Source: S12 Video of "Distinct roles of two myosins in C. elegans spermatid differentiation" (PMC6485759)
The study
The authors dissect spermatocytes from C. elegans males, culture them on slides and film them live through meiosis and spermatid differentiation. In this process cellular contents are divided between spermatids and a cell remnant called the residual body. They test what two actin-based motors, myosin II (NMY-2) and myosin VI (SPE-15), do in it.

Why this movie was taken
It is the mutant recording in a comparison of ribosome distribution in control (him-5) and myosin VI mutant cells. It shows two connected secondary spermatocytes from a spe-15(hc75);him-5(e1490) male; hc75 is a premature stop in myosin VI, and him-5 is the control background, used because it yields many males. Green is RPL-5::GFP, a large-subunit ribosomal protein used to label ribosomes. Panels appear to be, left to right: GFP, transmitted light (probably DIC), and overlay of the two. Spinning-disk confocal, focused on the middle of the cells, 20 °C according to the matching figure. One frame every 20 s for 46 min; clock printed in each panel. Scale bar 5 µm.

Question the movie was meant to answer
Where is the ribosome label in these mutant cells, and does its distribution change over time?

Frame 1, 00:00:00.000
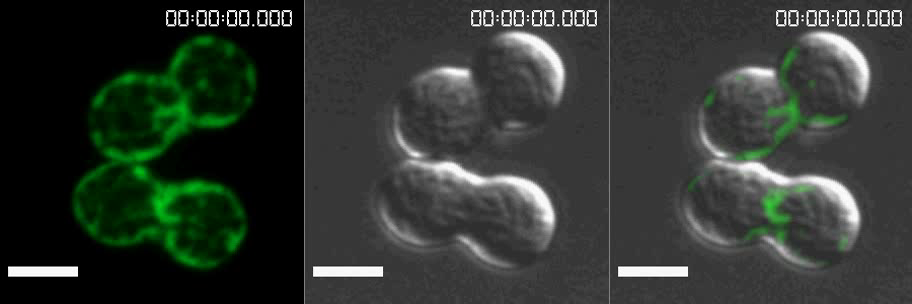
Two sister secondary spermatocytes, products of meiosis I, are completing meiosis II, and each now has two lobes that should become spermatids. In wild-type worms, cytokinesis at this stage gives way to budding. Haploid nuclei, mitochondria and the fibrous body-membranous organelles, which carry major sperm protein, stay in the spermatids, while ribosomes, actin, tubulin and surplus membrane go into a central residual body. The spermatids are left small and without translation machinery. Myosin VI walks toward actin minus ends and is known to help with this sorting. These cells carry a premature stop in it, so the movie asks whether ribosomes still clear from the spermatids without this motor.

Both spermatocytes are already constricted, suggesting anaphase II or later: the upper pair is deeply notched, the lower still a broad-waisted dumbbell. RPL-5::GFP is strongest at the junction between the lobes, where a residual body would normally form, yet it also lines the cortex of every lobe and threads through the interiors, probably around packed organelles. The overlay shows only the strongest label, so the GFP panel is the better guide. Ribosomes are therefore enriched at the division zone but not cleared from the lobes, and no distinct residual body is visible. One frame cannot tell whether that is delay or defect.

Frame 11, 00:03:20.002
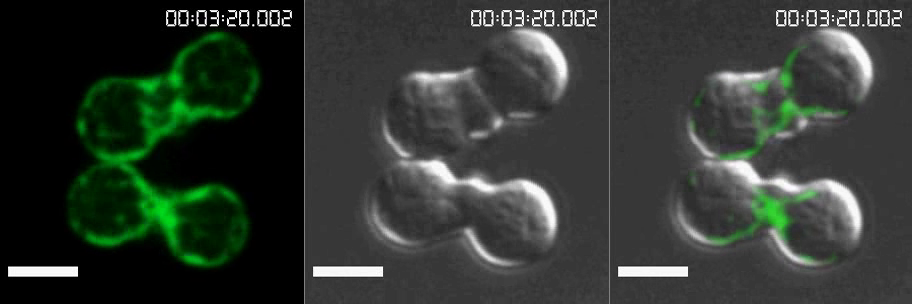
The spermatocytes are moving from furrowing to building a central compartment between their lobes, probably the start of a residual body. The upper cell is ahead: its lobes separate while a smooth zone opens between them. A small bulge fills one side of its notch from about 1:40, and the opposite side broadens into a shoulder by 3:20. Probably the cleavage furrow is relaxing and surplus membrane and cytoplasm are gathering there, as in wild-type budding, so this step can begin without myosin VI.

The lower cell is still narrowing its waist, although a small surface bump now rises there. Its RPL-5::GFP gathers into a compact X-shaped focus, partly perhaps because constriction brings the labelled cortices together. In the upper cell, ribosomes instead outline the new zone and leave a darker core, so the compartment is not simply filling with them. Ribosomes also still line every lobe, so enrichment at the centre has not yet become clearance.

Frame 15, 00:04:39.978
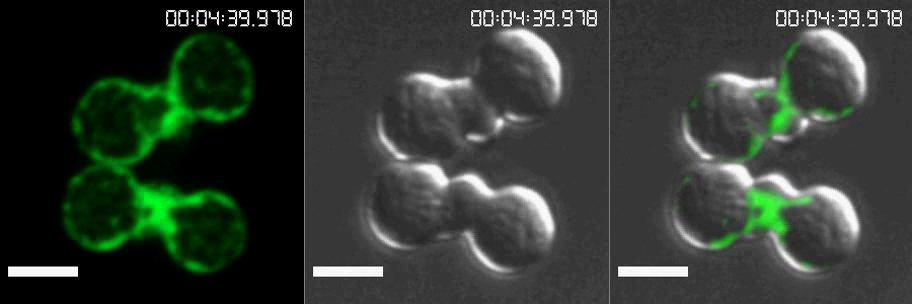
The lower spermatocyte has now joined the upper one in building a residual body. The small bump on its waist swells steadily into a rounded bulge between the lobes, and RPL-5::GFP spreads from the X-shaped focus to fill much of the widening bridge. Because the label grows as the waist broadens, constriction bringing the cortices together no longer explains it well; ribosomes are probably entering with cytoplasm from the lobes.

In the upper cell, the label outlining the central zone condenses within about 40 s into a focus against one lobe, beside the small bulge, and then brightens. A smooth, weakly labelled pocket persists toward the other lobe. It holds roughly twice the label of that lobe's interior and lacks its specks, so it does not exclude ribosomes as packed organelles would; it may be fairly uniform cytoplasm, although blur from the bright label beside it could add signal. That other lobe is rounding up as its shoulder begins to dip.

Ribosome gathering can therefore start without myosin VI, perhaps driven by cortical flow or other motors. All four lobes still keep a cortical rim and internal label, so clearance remains incomplete.

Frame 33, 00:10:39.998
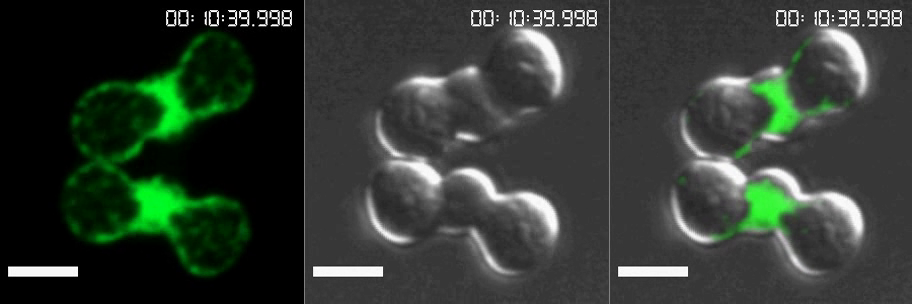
Both spermatocytes are now loading ribosomes into a residual body. In each, RPL-5::GFP fills in from a focus to a solid mass spanning the bridge between the lobes, mostly by about 8:40, with slower gain afterward. Over the same minutes the cortical rims thin and become patchy, and the arms of the lower cell's X shorten. Bleaching could dim the rims but not brighten the centre, so ribosomes are probably draining inward, perhaps with cortical flow.

In the upper cell, the label separating the smooth pocket from its neighbouring lobe fades, and the pocket dims until it nearly matches the lobe's interior by about 9:00 to 10:40. It is being absorbed into that rounding lobe, and so now looks like spermatid-side content rather than the compartment's core as I first suggested. What it contains cannot be told without another marker.

The smooth central domes also enlarge, most clearly in the lower cell. Bulk ribosome accumulation thus proceeds without myosin VI, but every lobe keeps a faint rim and internal specks, and none has pinched off.

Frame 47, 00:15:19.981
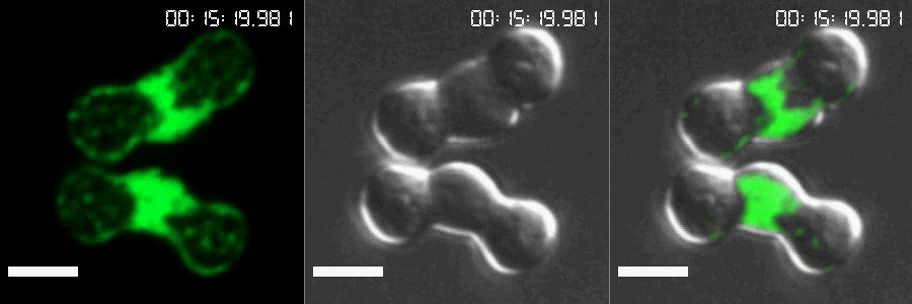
Both spermatocytes are slowly enlarging the central compartment without yet separating it from the future spermatids. In the lower cell the dome broadens until its outline runs almost smoothly into the larger lobe. In the upper cell the notch on one side gradually fills out, leaving a wide, nearly straight-sided bridge. Surplus membrane and cytoplasm are probably still entering, while the necks that would free the spermatids, still about 4 to 5 µm wide, are not tightening.

RPL-5::GFP changes little until 15:00. The upper cell's mass stays pinched into an hourglass where the contents of the two lobes bulge toward each other, and the smooth pocket remains against its rounding lobe. Then, within the single 20 s frame to 15:20, both ribosome masses together look about a quarter larger, the pocket vanishes and specks sharpen inside the lobes. Both cells jump at once, so this is mostly a change of focal plane rather than a sudden influx.

Every lobe still keeps its rim and specks, so ribosomes are strongly concentrated centrally without myosin VI, but clearance has slowed or stalled short of completion.

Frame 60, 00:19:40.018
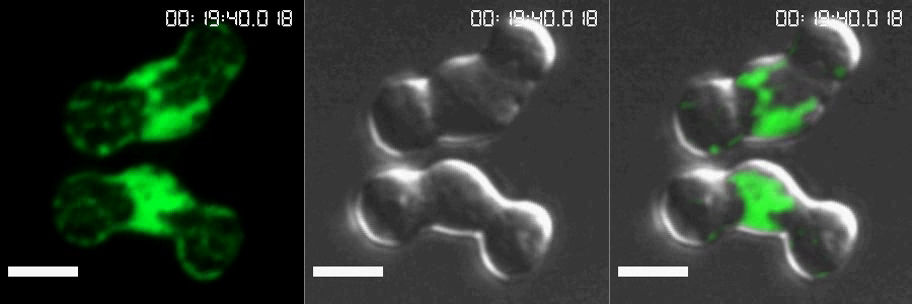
The two spermatocytes are now diverging. The upper one is losing the compactness of its central ribosome pool. The RPL-5::GFP hourglass thins at its waist to a narrow, beaded link, while its two ends draw out along the sides of the bridge toward the far lobe. A ribosome-poor region, crossed by faint strands, occupies much of the widening, smooth central compartment. It lies on the far lobe's side of the hourglass and runs into that lobe's contents, so it is not the earlier pocket, which sat against the other lobe. It may be spermatid organelles not held back from the residual body, or a vacuole or membrane-rich zone.

The lower cell keeps its solid ribosome mass. Small dark holes become distinct within it by about 18:20 and are less clear at the end, probably organelles or vesicles moving through. Its smaller lobe rounds up, and one side of its neck sharpens slightly, without separating.

Residual cortical label in one upper-cell lobe beads into a bright spot. Ribosomes thus stay concentrated centrally without myosin VI, but the boundary between compartments remains poorly resolved.

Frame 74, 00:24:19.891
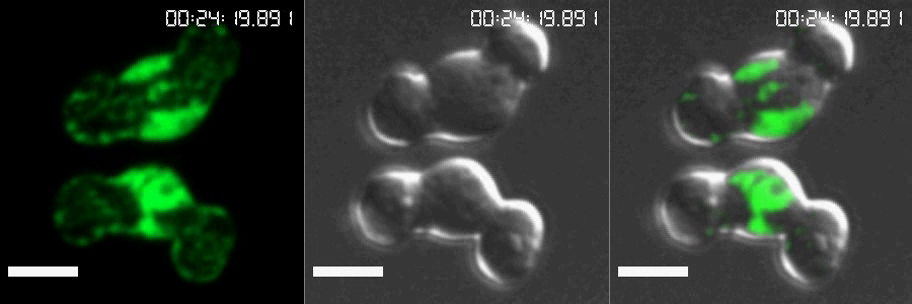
The central ribosome pools are being invaded and split rather than becoming cleaner residual bodies. In the upper cell, the beaded RPL-5::GFP link weakens until, by about 23:40, it detaches as a small island between two pools along the sides of the bridge. Ribosome-poor material now runs almost continuously from one lobe through the central compartment. The compartment looks fuller, and its end nearest the far lobe turns granular, perhaps vesicles or organelles that were not held back in the spermatid.

The lower cell begins to resemble it. Its label narrows toward the flatter side from about 21:20, as dark contents press in from both lobes, and a distinct hole opens beneath the dome by the end. The dome rounds and its groove with the smaller lobe deepens, so shaping continues without visible separation.

Rims and specks persist in every lobe. Without myosin VI, ribosomes still concentrate centrally, but what seems to be failing is probably exclusion of other contents; a focal-plane shift could contribute.

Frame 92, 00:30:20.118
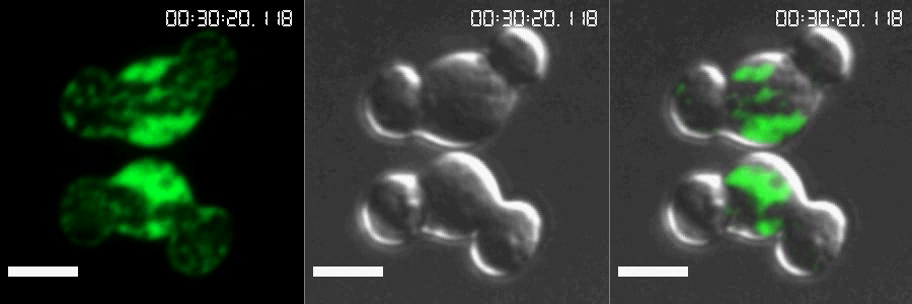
The future spermatids are rounding up, but their necks are hardly closing. Across this interval the measurable necks stay about 4 to 5 µm wide while the lobes shrink slightly and the residual bodies keep growing, so the grooves deepen mainly because the residual bodies swell. In the upper cell the far lobe is nearly spherical and the other lobe is an ovoid cap. In the lower cell, the boundary between the larger lobe and the domed residual body sharpens into a curved edge from about 27:20. No lobe visibly detaches.

This boundary forms in the wrong place for clean sorting. In the lower cell, ribosome-poor material lies on the residual-body side of the new edge, probably organelles that should have stayed in the spermatid. As it presses between the lobes, the RPL-5::GFP bridge thins almost to breaking, separating a broad pool under the dome from a small one on the flatter side.

In the upper cell the ribosomes fray into more streaks between dark material. Rims and specks remain in all lobes, so budding shape changes continue late without myosin VI, without matching progress in sorting.

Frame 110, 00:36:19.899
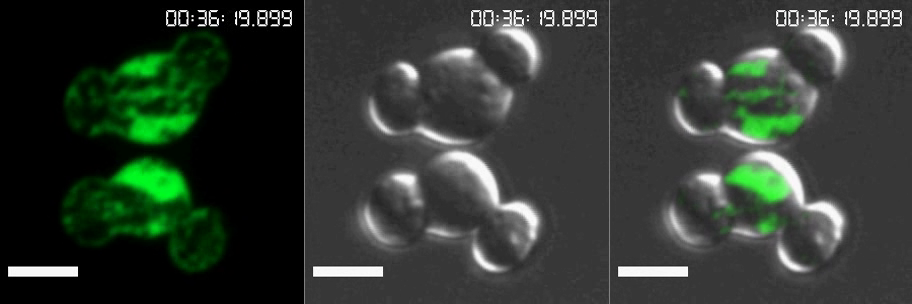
The future spermatids make only a partial, passing attempt to pinch in, and their contents remain poorly partitioned. In the lower cell, the smaller lobe's neck narrows from about 3.9 to 3.3 µm by 33:20, and its RPL-5::GFP outline becomes nearly a closed circle around 34:20; by 36:20 the neck is already a little wider. The lobe itself looks smaller over the same minutes, so a drifting focal plane may account for part of this. The larger lobe's neck, never narrower than about 4 µm, also begins to broaden.

The thin ribosome bridge gives way by about 32:20. The pool under the dome then packs into a smooth-edged cap as its dark hole fades, while the pool on the flatter side shrinks. Ribosome-poor material now occupies a continuous band across the residual body, reaching to the larger lobe, so ribosomes are being segregated from other contents inside this compartment.

In the upper cell the residual body rounds, and the central ribosome island stretches into a thin streak between dark zones. Vesicle-like bumps sharpen near the far lobe, possibly organelles or membrane that were not kept in the spermatid.

Rims and specks persist in every lobe. Without myosin VI, ribosome clearance is no longer progressing.

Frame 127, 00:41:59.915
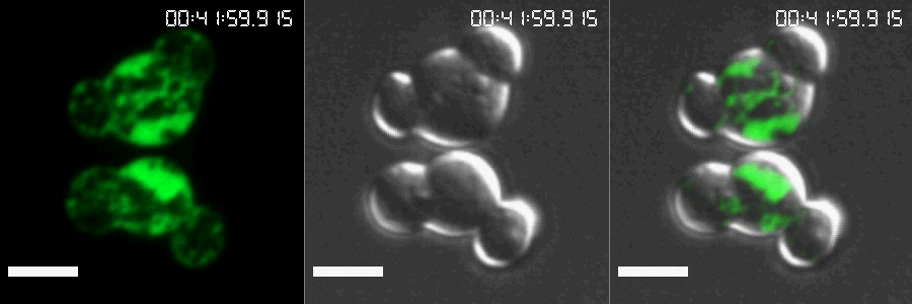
The upper residual body is being remodelled inside without its spermatids becoming cleaner. From about 37:20 its central RPL-5::GFP streak thickens, sprouts a side strand toward the far lobe and becomes a branched network by about 40:00. Dark zones still separate it from the two main pools, as though ribosomes occupy cytoplasm squeezed between organelles or vacuoles. In wild-type cells such organelles would mostly stay in the spermatids.

In the lower cell, neck shaping at the larger lobe appears to reverse. The curved boundary that separated it from the residual body fades, mostly after 40:00, and the two outlines run together more broadly. The neck is probably relaxing, which would mean it was never sealed, though a tilt or focus shift could also soften the edge. The ribosome cap narrows and its edge becomes ragged, while the smaller lobe stays pinched but attached.

Specks stand out more in several lobes of both cells, so focus may contribute. Their persistence still argues against late completion of clearance without myosin VI.

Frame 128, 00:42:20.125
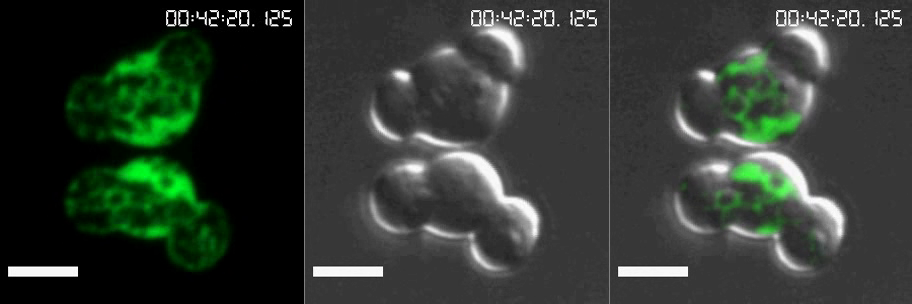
This interval probably shows a different plane through the cells rather than a new sorting step. Within one 20 s frame, RPL-5::GFP resolves into rings around dark, round bodies in both spermatocytes: one punched into the ribosome cap of the lower cell, one near its larger lobe's junction with the residual body, and several in the upper cell's network. In the same frame the smaller lower lobe appears about 15% wider in its ribosome label, as expected if the plane moved nearer that lobe's middle. A focus shift explains all of this better than organelles drifting.

The holes in the lower cell are roughly 0.7 µm across, so ribosomes probably fill the cytoplasm between discrete bodies, perhaps fibrous body-membranous organelles or vacuoles; condensed nuclei cannot be excluded without another marker. Round holes alone do not show missorting, because a control residual body recorded in the same study carries one about 1 µm wide inside its otherwise solid ribosome mass. What sets these cells apart is how far the ribosome pool is broken into a network. The hole I earlier described as fading from the cap may simply have left the focal plane.

The new plane also brings out label inside the smaller lower lobe, where specks were already present, so ribosome clearance there remains incomplete.

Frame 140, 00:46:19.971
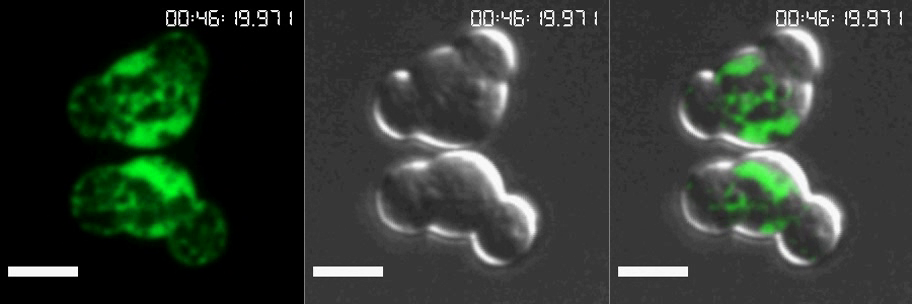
The system ends the recording in an incompletely sorted, still connected state: ribosomes are concentrated in the residual bodies but not cleared from the future spermatids. In the upper cell, the RPL-5::GFP pool beside the lobes condenses into a smooth oval, and the strands linking it to the central network thin and break. The network itself coarsens into clumps around a persistent dark pocket, probably organelles or a vacuole that excludes ribosomes.

In the lower cell, the round hole in the ribosome cap fades gradually, mostly after about 45:00, leaving a nearly continuous band. This gradual loss fits a body drifting out of the plane. The ring near the larger lobe keeps its dark centre but opens slowly on one side, with no sudden change of focus at the end. That lobe's groove stays shallow and its neck has widened to about 5.2 µm, nearly the width of the lobe; the smaller lobe stays attached.

All four lobes keep label, and their interiors are brighter than at 10:40, so clearance has stopped or slightly reversed, though shrinking lobes and shifts of focus could add to this. Across the movie, ribosomes gather centrally without myosin VI, but clearance is incomplete and the pools become interrupted by other contents.

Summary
Budding secondary spermatocytes normally keep nuclei, mitochondria and sperm organelles in the spermatids and send ribosomes into a residual body (PMC8021524). Here, two sister spermatocytes lacking functional myosin VI start with RPL-5::GFP along the cortex and inside every lobe, strongest at the division zone (0:00). A central compartment swells between the lobes, and by about 8:40–10:40 ribosomes fill the bridges as solid masses while the cortical rims thin. The lobes shrink from about 6.6 to 4.5–5 µm across as the upper residual body grows to about 7.5 µm, so cytoplasm and membrane are probably moving inward. After 15:20, ribosome-poor material occupies more of the centre, first in the upper cell, and splits the ribosome pools (24:20; lower bridge broken by about 32:20). The lobes round, but their necks stay wide: the tightest narrows only to about 3.3 µm (33:20) and then reopens. The lower cell's larger lobe broadly rejoins its residual body. At 46:20 no spermatid has visibly separated, and the upper ribosome network surrounds dark pockets, probably organelles or vacuoles.

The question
The ribosomes become concentrated in the residual body, and their distribution changes in two phases. They first gather from cortex and lobes into a compact central mass (0:00 to 10:40). That mass is then divided into peripheral pools, islands and strands (24:20, 36:20, 46:20), while weak rims and specks remain in all lobes. The bright central pool holds at most about half of the label in the plane, and lobe label does not fall further after about 10 min. In the control recording from the same study, by contrast, more than 80% is in the residual bodies within about 10 min of furrowing, the lobes fall to background, and the pool stays solid apart from small round holes. Without myosin VI, then, ribosomes accumulate centrally but neither clear fully nor stay a uniform pool. This rests on two sister mutant cells and one control pair, and the sudden changes at 15:20 and 42:20 are mostly focus shifts.

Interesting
1. Ribosome-poor material enters the residual bodies while ribosomes remain there. Myosin VI may retain or return spermatid contents as well as help empty the lobes of ribosomes. The intrusion is fairly certain, its identity is not. Image RPL-5::GFP with mitochondrial, DNA or MSP markers in control and mutant.

2. The lower cell's larger lobe loses its boundary after about 40:00, and its neck widens from about 4.1 µm (33:20) to 5.2 µm (46:20). An unsealed neck may relax when the final constriction fails; myosin VI is thought to constrict this neck (PMC8021524), and in a longer recording of another spe-15 mutant from the same study the lobes appear to sink back into the residual body. Fairly sure of the widening, less of its cause. Use a membrane marker with z-stacks, and test cytoplasmic continuity by photobleaching or photoactivation.

3. Ribosomes collect early as the cortical rims fade, suggesting cortical flow that does not need myosin VI, perhaps driven by NMY-2. In another spe-15 recording from the same study NMY-2 later lingers at the necks and lobe cortex, so misplaced pulling might also stop clearance. The timing is clear, the mechanism is a guess. Photoconvert cortical ribosomes to track them, image NMY-2 and actin together, and inactivate temperature-sensitive NMY-2 after furrowing.

